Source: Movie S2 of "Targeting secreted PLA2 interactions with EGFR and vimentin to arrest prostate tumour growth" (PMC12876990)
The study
The authors ask how hGIIA, a secreted human phospholipase A2 (group IIA), acts on prostate cancer cells, and test cyclic peptides derived from its sequence. One part of the work concerns hGIIA and vimentin, an intermediate filament protein of the cytoskeleton.

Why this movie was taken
It is part of the live-cell description of hGIIA and vimentin, without peptide inhibitor. The legend says the cells are LNCaP (human prostate cancer); the methods describe this transfection only for PC-3. Cells were transfected with vimentin-EGFP (green, vimentin) and given purified hGIIA labelled with Alexa Fluor 568 (red, 200 ng/mL) for 24 hours. Yellow is where green and red overlap in the image. Single panel, confocal fluorescence, 37 °C. There is no cell outline or nuclear marker, and cells without the plasmid would show no green. Scale bar 10 µm. The file has 500 frames; no clock is printed and the frame interval for this movie is not stated.

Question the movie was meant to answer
How do the hGIIA spots behave over time, and how does their behaviour relate to the position of vimentin?

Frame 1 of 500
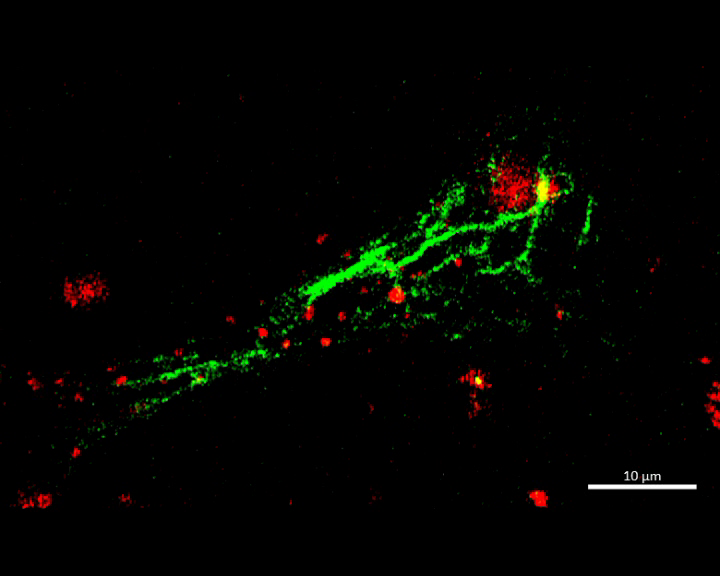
Vimentin forms intermediate filaments that give a cell tensile strength and help position its organelles, including endosomes and lysosomes. hGIIA is normally secreted and cleaves phospholipids, but in other cells it has also been reported to bind vimentin and enter the cell. After 24 hours with labelled hGIIA, the movie asks whether the protein sits in mobile carriers or stays put, and whether vimentin position governs which.

Here one cell expressing vimentin-EGFP carries thick bundles that branch into finer strands, together spanning roughly 50 µm along what is probably its long axis. hGIIA is concentrated in discrete spots, mostly about 1 µm or less, as expected if it was taken up into endosomes or lysosomes, though no marker confirms that. Many spots lie beside the bundles rather than on them, including a larger round one touching a short side strand. The strongest overlap is where strands converge at one end, next to a diffuse hGIIA patch 4–5 µm wide that is largely free of vimentin signal. Such overlap shows proximity within optical resolution, not binding.

Other hGIIA spots lie far from labelled filaments, perhaps in untransfected neighbours, in unlabelled parts of this cell or stuck to the substrate. A single frame cannot show which spots move.

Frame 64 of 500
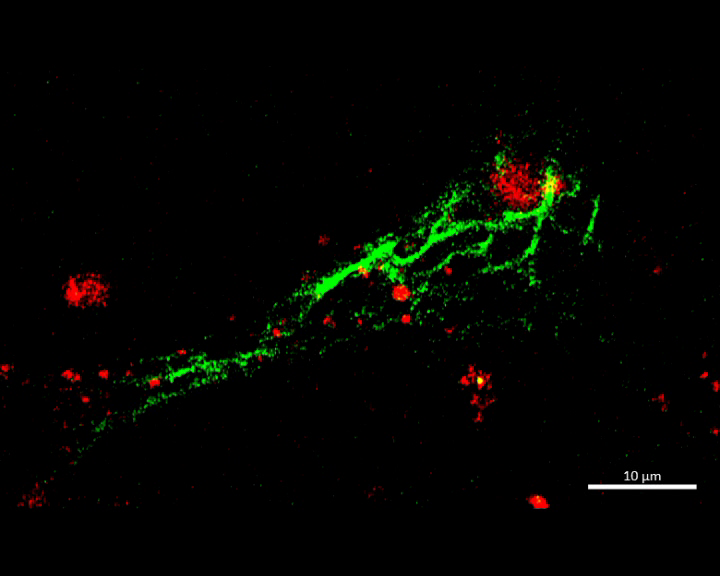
Two behaviours of hGIIA now separate: some spots travel while others hold position. One spot that starts below the lower tip of the thick bundle runs about 4–5 µm along the cell's long axis in the first dozen frames, pauses, then advances unevenly by roughly another 3 µm and settles just under the large round spot. Spots along the thin end of the cell also rearrange. Such directed movement probably reflects endosomes pulled by motors along unlabelled microtubules, because vimentin filaments lack polarity and are not known motor tracks.

The large spot stays beside its vimentin strand, and the diffuse patch stays at the convergence, while the network keeps its branching and shifts slightly. A small spot beside a fine strand also waits for more than 50 frames, then slips about 1 µm. All this fits tethering or caging by vimentin. But several hGIIA clusters far from any labelled filament are equally stationary, so immobility alone does not implicate vimentin. Without a known frame interval, speeds cannot be calculated.

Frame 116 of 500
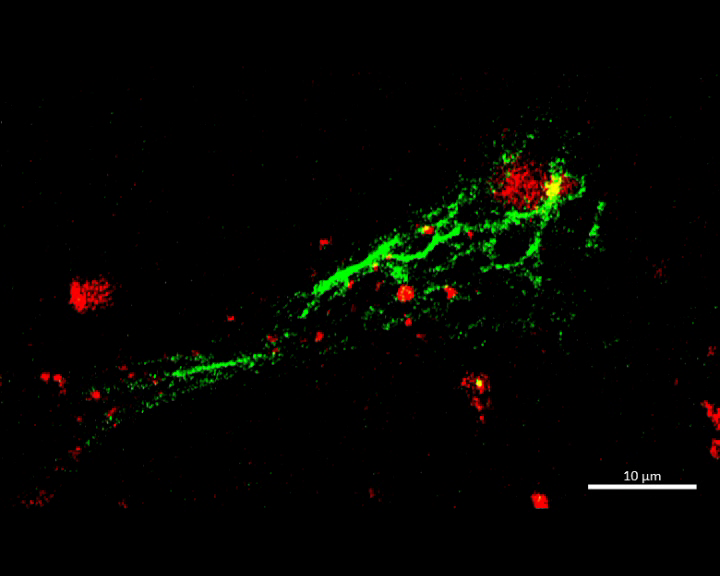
HGIIA carriers near the vimentin network switch between pausing and travelling, so being parked is not a fixed state. The spot I described as settling under the large round spot was only pausing: it creeps away, then advances more quickly, covering about 4 µm toward the branched end. The small spot that had waited beside a fine vimentin strand now leaves it, drops about 3 µm into that carrier's path, turns and moves forward until the two can no longer be separated, whether by contact, fusion or overlap in projection. Meanwhile a second spot appears to follow much the same route and reaches the vacated position. A shared path suggests a common track, probably an unlabelled microtubule.

Another small spot leaves the bundle's end at the fork, travels about 2.5 µm to the upper branch and joins a spot already there, so the pair now overlaps vimentin. The large spot and diffuse patch still hold position, and the convergence keeps its overlap. Thus vimentin lies beside both mobile and stationary hGIIA; proximity alone does not immobilise it, though size or stronger attachment might.

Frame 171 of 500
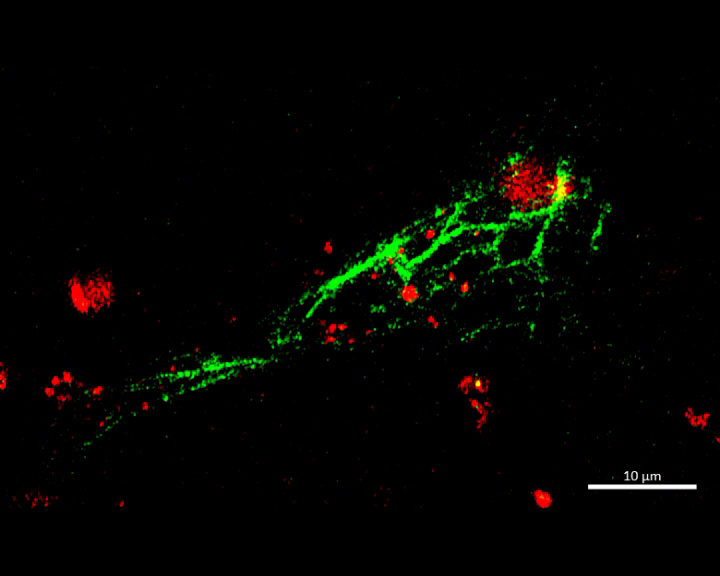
HGIIA clusters now come apart, and a piece of one slides along the vimentin bundle. The cluster on the upper branch sheds small spots. One returns to the bundle's end at the fork, then advances along the upper edge toward the thin end, overlapping vimentin, and slows after about 2 µm; the larger remnant stays but loses its overlap. Movement can therefore continue during close vimentin contact.

The two spots that had merged beyond the large round spot also separate early. The smaller drops back about 1–1.5 µm, waits, then moves up past its former partner to sit about 1.5 µm from it. The spot beneath the large one creeps roughly 2 µm the same way and stops. Several hGIIA spots also gather below the thick bundle, where labelled vimentin is sparse, so clustering does not require a visible filament.

Near the branched end, vimentin strands now enclose a loop. The diffuse patch and the convergence shift together by roughly 0.6 µm while a cluster outside the network barely moves, which suggests attachment or shared cytoplasm. Another remote cluster moves and changes shape, so not all distant hGIIA is stationary.

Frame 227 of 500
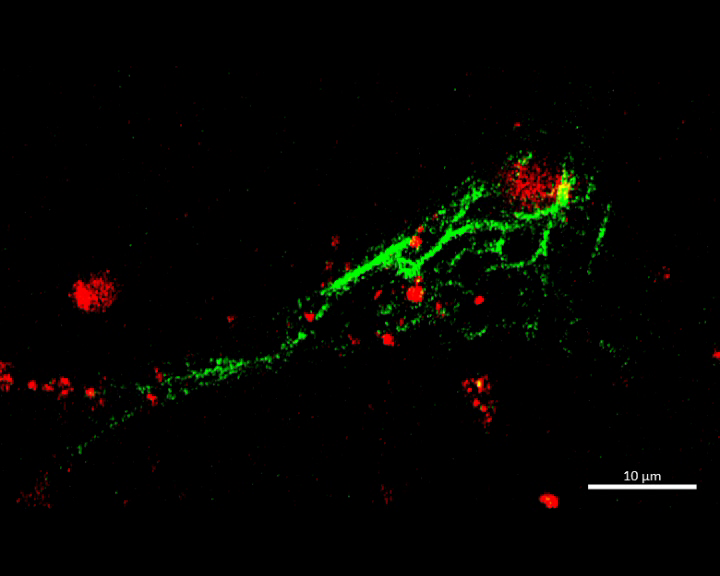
Some hGIIA carriers now stop beside vimentin and others leave, and they travel in both directions. One spot appears at the lower tip of the thick bundle early in the interval and then holds still, a new arrest next to filament. The smaller of the two spots beyond the large round spot runs about 3 µm onto a middle vimentin strand, overlaps it for some 25 frames, then fades there. Its neighbour backs off slightly, pauses, then moves about 2.5–3 µm further from the large spot. Near the fork, a spot that had waited beside the upper branch moves about 1.5 µm back to the bundle's end, with a smaller one apparently following. Opposite directions fit carriers on microtubules with different motors or mixed polarity, though neither is labelled.

The cluster beneath the bundle compacts briefly, then disperses, so clustering there is reversible. At the thin end, spots form a row beyond clear vimentin signal, probably along a process with unlabelled tracks.

The large spot and diffuse patch remain beside vimentin. A small spot meets the large one late on and can no longer be resolved from it, by contact or fusion. A similar-sized patch without visible filaments also stays put, so vimentin may favour retention but cannot be shown to be required.

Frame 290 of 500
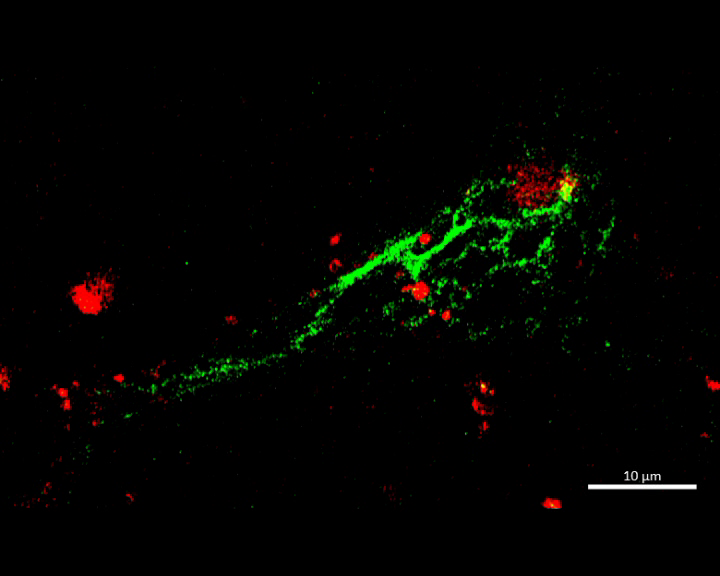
HGIIA now moves along vimentin itself as well as beside it. A small spot leaves the side of the fork spot and runs about 3–3.5 µm along the thick bundle toward the thin end, overlapping filament most of the way, then parks there. Close vimentin contact therefore does not stop transport, although the motor track is probably an unlabelled microtubule.

A single carrier also reverses direction. The spot that had moved away from the large round spot goes about 2–3 µm further, turns, and returns roughly 6 µm in uneven steps to come alongside a smaller spot. This strengthens the case for opposing motors, probably dynein and kinesin, since diffusion would not readily give such a sustained return. The arrest at the bundle's lower tip was only temporary: that spot fades, having moved or left the focal plane.

The fork spot and large spot shift about 0.5 µm with the filaments, as expected from tethering, caging or shared cytoplasmic movement. The bulge on the large spot's vimentin-facing side gives way to small spots on its thin-end side, so other carriers dock there. The upper branch becomes patchier, through remodelling, bleaching or focus change; patch and convergence dim together, which favours focus.

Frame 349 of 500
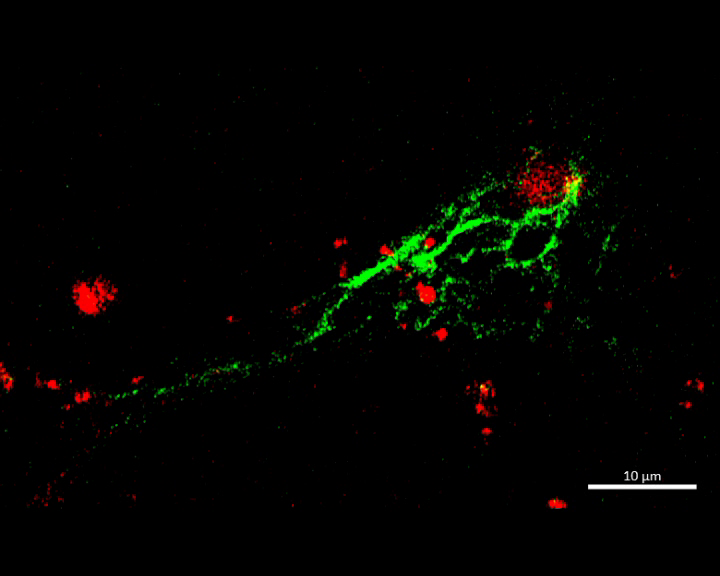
A larger hGIIA carrier now travels along the vimentin bundle. A spot emerges overlapping the lower bundle after the middle of the interval, advances about 3 µm along its edge toward the fork, then slows over roughly another 1 µm. It may come from the pair waiting beside the bundle, but its origin is uncertain. Together with the earlier run toward the thin end, this shows traffic both ways along the bundle. The motor track is probably a microtubule nearby, although in other cells vimentin and microtubules are linked yet rarely run together over long distances (PMC12989643).

The stop beside the smaller spot was again a pause: the larger carrier soon moves about 2 µm away from the large round spot, waits, then creeps about 1 µm sideways. Small spots beside the large one press against it and merge in outline. The fork and large spots stay put, although the side strand near the large spot looks shorter, so direct contact with that visible strand may not be what holds it.

Vimentin in the thin process falls by more than half while the main network keeps its extent, so uniform bleaching cannot explain it; withdrawal or a local focus change could. hGIIA spots remain in view there. The loop near the branched end becomes rounder.

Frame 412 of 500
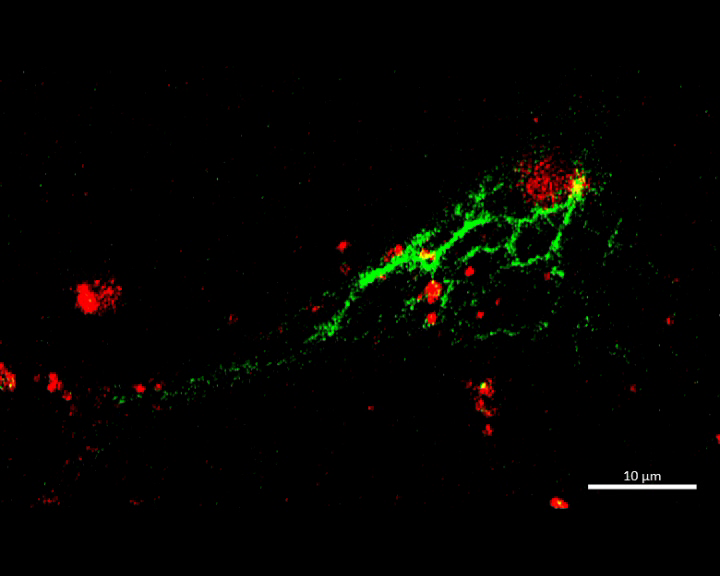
The larger hGIIA carrier below the large round spot makes the longest run so far, and it ends on vimentin. It turns toward the branched end, travels about 10 µm over roughly 25 frames, leaves a smaller spot behind on the way, and overlaps the strand bordering the loop. It holds there for about a dozen frames, then retreats about 3.5–4 µm. This is a docking that can be released, although projection could mimic contact. A sustained run, stop and return again suggests alternating motor engagement on unlabelled microtubules.

A different spot appears on the thin-end side of the large spot, its origin unclear. It waits, moves about 2.5 µm back toward the large spot, pauses, and goes about 2.5 µm more to stop beneath it, so successive carriers use that position. Overlap at the thick bundle's lower tip likewise comes and goes. In the thin process, a spot advances roughly 2–3 µm toward the cell body, into a stretch with sparse vimentin.

By contrast, the fork spot moves about 1 µm inward and now overlaps the filament junction, consistent with entrapment or binding, though projection could produce this. The large spot and diffuse patch remain in place, so lasting retention is selective rather than the result of every vimentin contact.

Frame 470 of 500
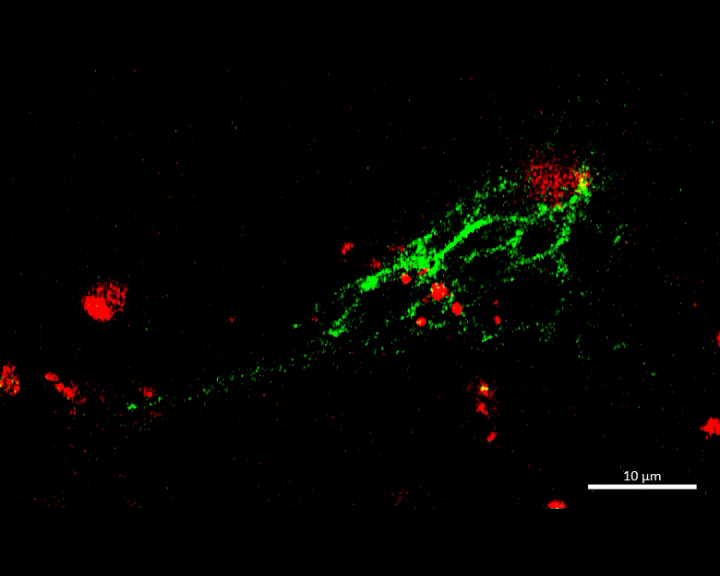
The hGIIA at the fork was only temporarily held. I read its overlap with the junction as possible entrapment, but the spot backs out unevenly over about 3 µm and ends beside the lower edge of the bundle, while the filaments barely shift. A smaller spot stays nearer the fork, so it may have split, or two spots may have been superimposed. Nearby, the cluster on the bundle's upper edge, probably the carrier that had run toward the fork, travels about 3 µm back along the bundle toward the thin end, stops, then partly returns, dimmer.

The spot that had retreated from the loop runs a further 3–3.5 µm toward the large round spot and meets the carrier beneath it, completing most of a round trip. Two spots then separate, one continuing nearly 3 µm before stopping. Their identities are lost at contact, so passing, swapping or fusion and splitting all remain possible.

The large spot and diffuse patch persist, even as overlap at the convergence falls by almost half and the loop becomes patchier, perhaps through bleaching or focus change. Their retention therefore does not track visible vimentin overlap closely.

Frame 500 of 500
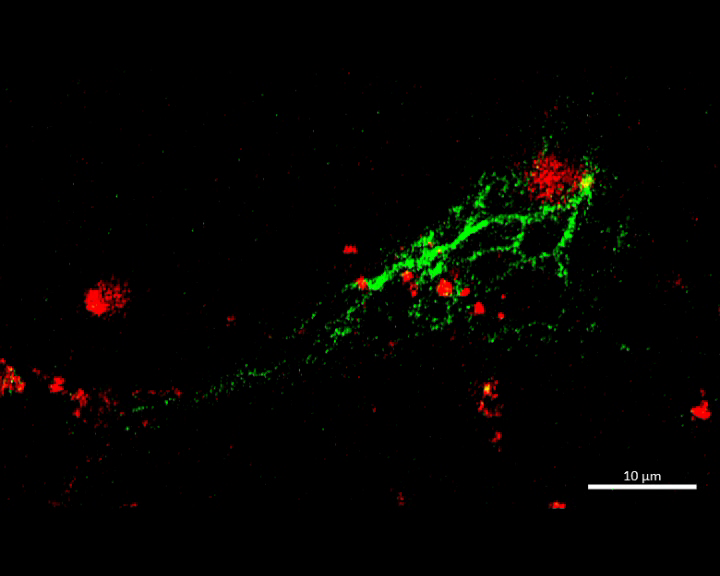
HGIIA carriers keep moving to the last frame, even right beside the structures that stay put. The smaller spot on the thin-end side of the large round spot waits, then runs about 4–5 µm toward the branched end, probably skirting the large spot's lower margin, and slows on its far side. The neighbouring carrier advances about 2 µm the same way, mostly early, then creeps. Meanwhile the cluster on the bundle's upper edge travels steadily about 2.5 µm along it in the opposite direction, reaching its lower tip, where it overlaps vimentin. Such opposed traffic still fits microtubule motors, with vimentin alongside.

The spot beside the bundle pauses, and the large spot shifts only about 0.5 µm with the network. Overlap at the convergence recovers only slightly and stays below half its starting area. The small rebound, shared with the diffuse patch, suggests focus wander, whereas the long decline could also include bleaching or filament loss.

Overall, vimentin neighbours both mobile and retained hGIIA. Selective retention is plausible, but this movie cannot show that vimentin causes it, and a remote cluster also moves almost 2 µm without visible filaments.

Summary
This cell carries hGIIA in small spots, probably endosomes or lysosomes, that move through cytoplasm organised partly by vimentin. Small carriers pause and run for about 2–10 µm, share a route below the large round spot (1–171), reverse (227–290), and slide along the thick bundle in both directions (126–158, 237–255, 326–346, 412–436, 482–500). They also meet, become unresolvable and separate (108–123, 437–443), which fits fusion and division but could be overlap. One carrier runs about 10 µm onto the strand bordering the loop, docks for about a dozen frames and comes most of the way back (360–440). Such movement fits motors on microtubules, although neither is labelled.

The large round spot and diffuse patch instead keep their places in the network. Over the movie, convergence, patch and large spot all travel about 3–4.5 µm toward the branched end, and the spot-to-convergence offset changes by only about 0.5 µm. Remote hGIIA shifts about 1–2 µm in roughly the same direction, so stage drift could account for part of this, but not all. Vimentin meanwhile remodels: strands enclose a loop by about 138, and vimentin signal in the thin process fades steadily from about frame 200 to under a tenth of its starting coverage. Coverage of the main network falls by only about a quarter, so uniform bleaching cannot explain the loss in the process.

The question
The movie answers partly. It clearly shows two behaviours: small hGIIA spots alternate between pauses and directed, reversible runs, while the large spot and diffuse patch move mainly with the vimentin network. Vimentin position does not predict which occurs. Small spots can wait beside or on a strand for 12–55 frames (1–56, 177–200, 387–399) and then leave or fade, others move while overlapping the bundle, and the fork spot overlaps the junction at 412 but has left by 470. hGIIA also persists far from visible filaments. Temporary docking is therefore well supported as apparent contact. Lasting retention by vimentin is possible but unproven: overlap is not binding, unlabelled vimentin may exist, one cell is shown, and there is no vimentin-free comparison. Without a frame interval, speeds are unavailable.

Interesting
1. The large spot and patch are carried with the network further than remote hGIIA moves, and small carriers repeatedly press against the large spot (219–345), whose outline grows by about a quarter and later shrinks back. It may be a lysosome or late endosome exchanging cargo, embedded in a vimentin-supported region of a moving cell or simply in shared cytoplasm. The co-movement and contacts are fairly certain, their cause is not. Membrane labelling, tracking relative to fixed beads, and vimentin knockout or disassembly would test it.

2. A remote hGIIA cluster keeps a small overlapping vimentin-channel signal without visible filaments throughout (1–500). It could contain vimentin fragments in a lysosome or debris, or be autofluorescence or bleed-through. Persistence is clear, identity very uncertain. Single-label controls, LAMP1 and vimentin antibody staining would help.

3. The diffuse patch stays beside the filament convergence even when overlap falls by more than half. This could be a pericentrosomal vesicle cluster or an aggresome, which vimentin surrounds in other cells (PMC5144149). Position is well supported, identity a guess. Pericentrin, LAMP1 and ubiquitin markers with z-stacks would distinguish them, and nocodazole should disperse a microtubule-dependent vesicle cluster.

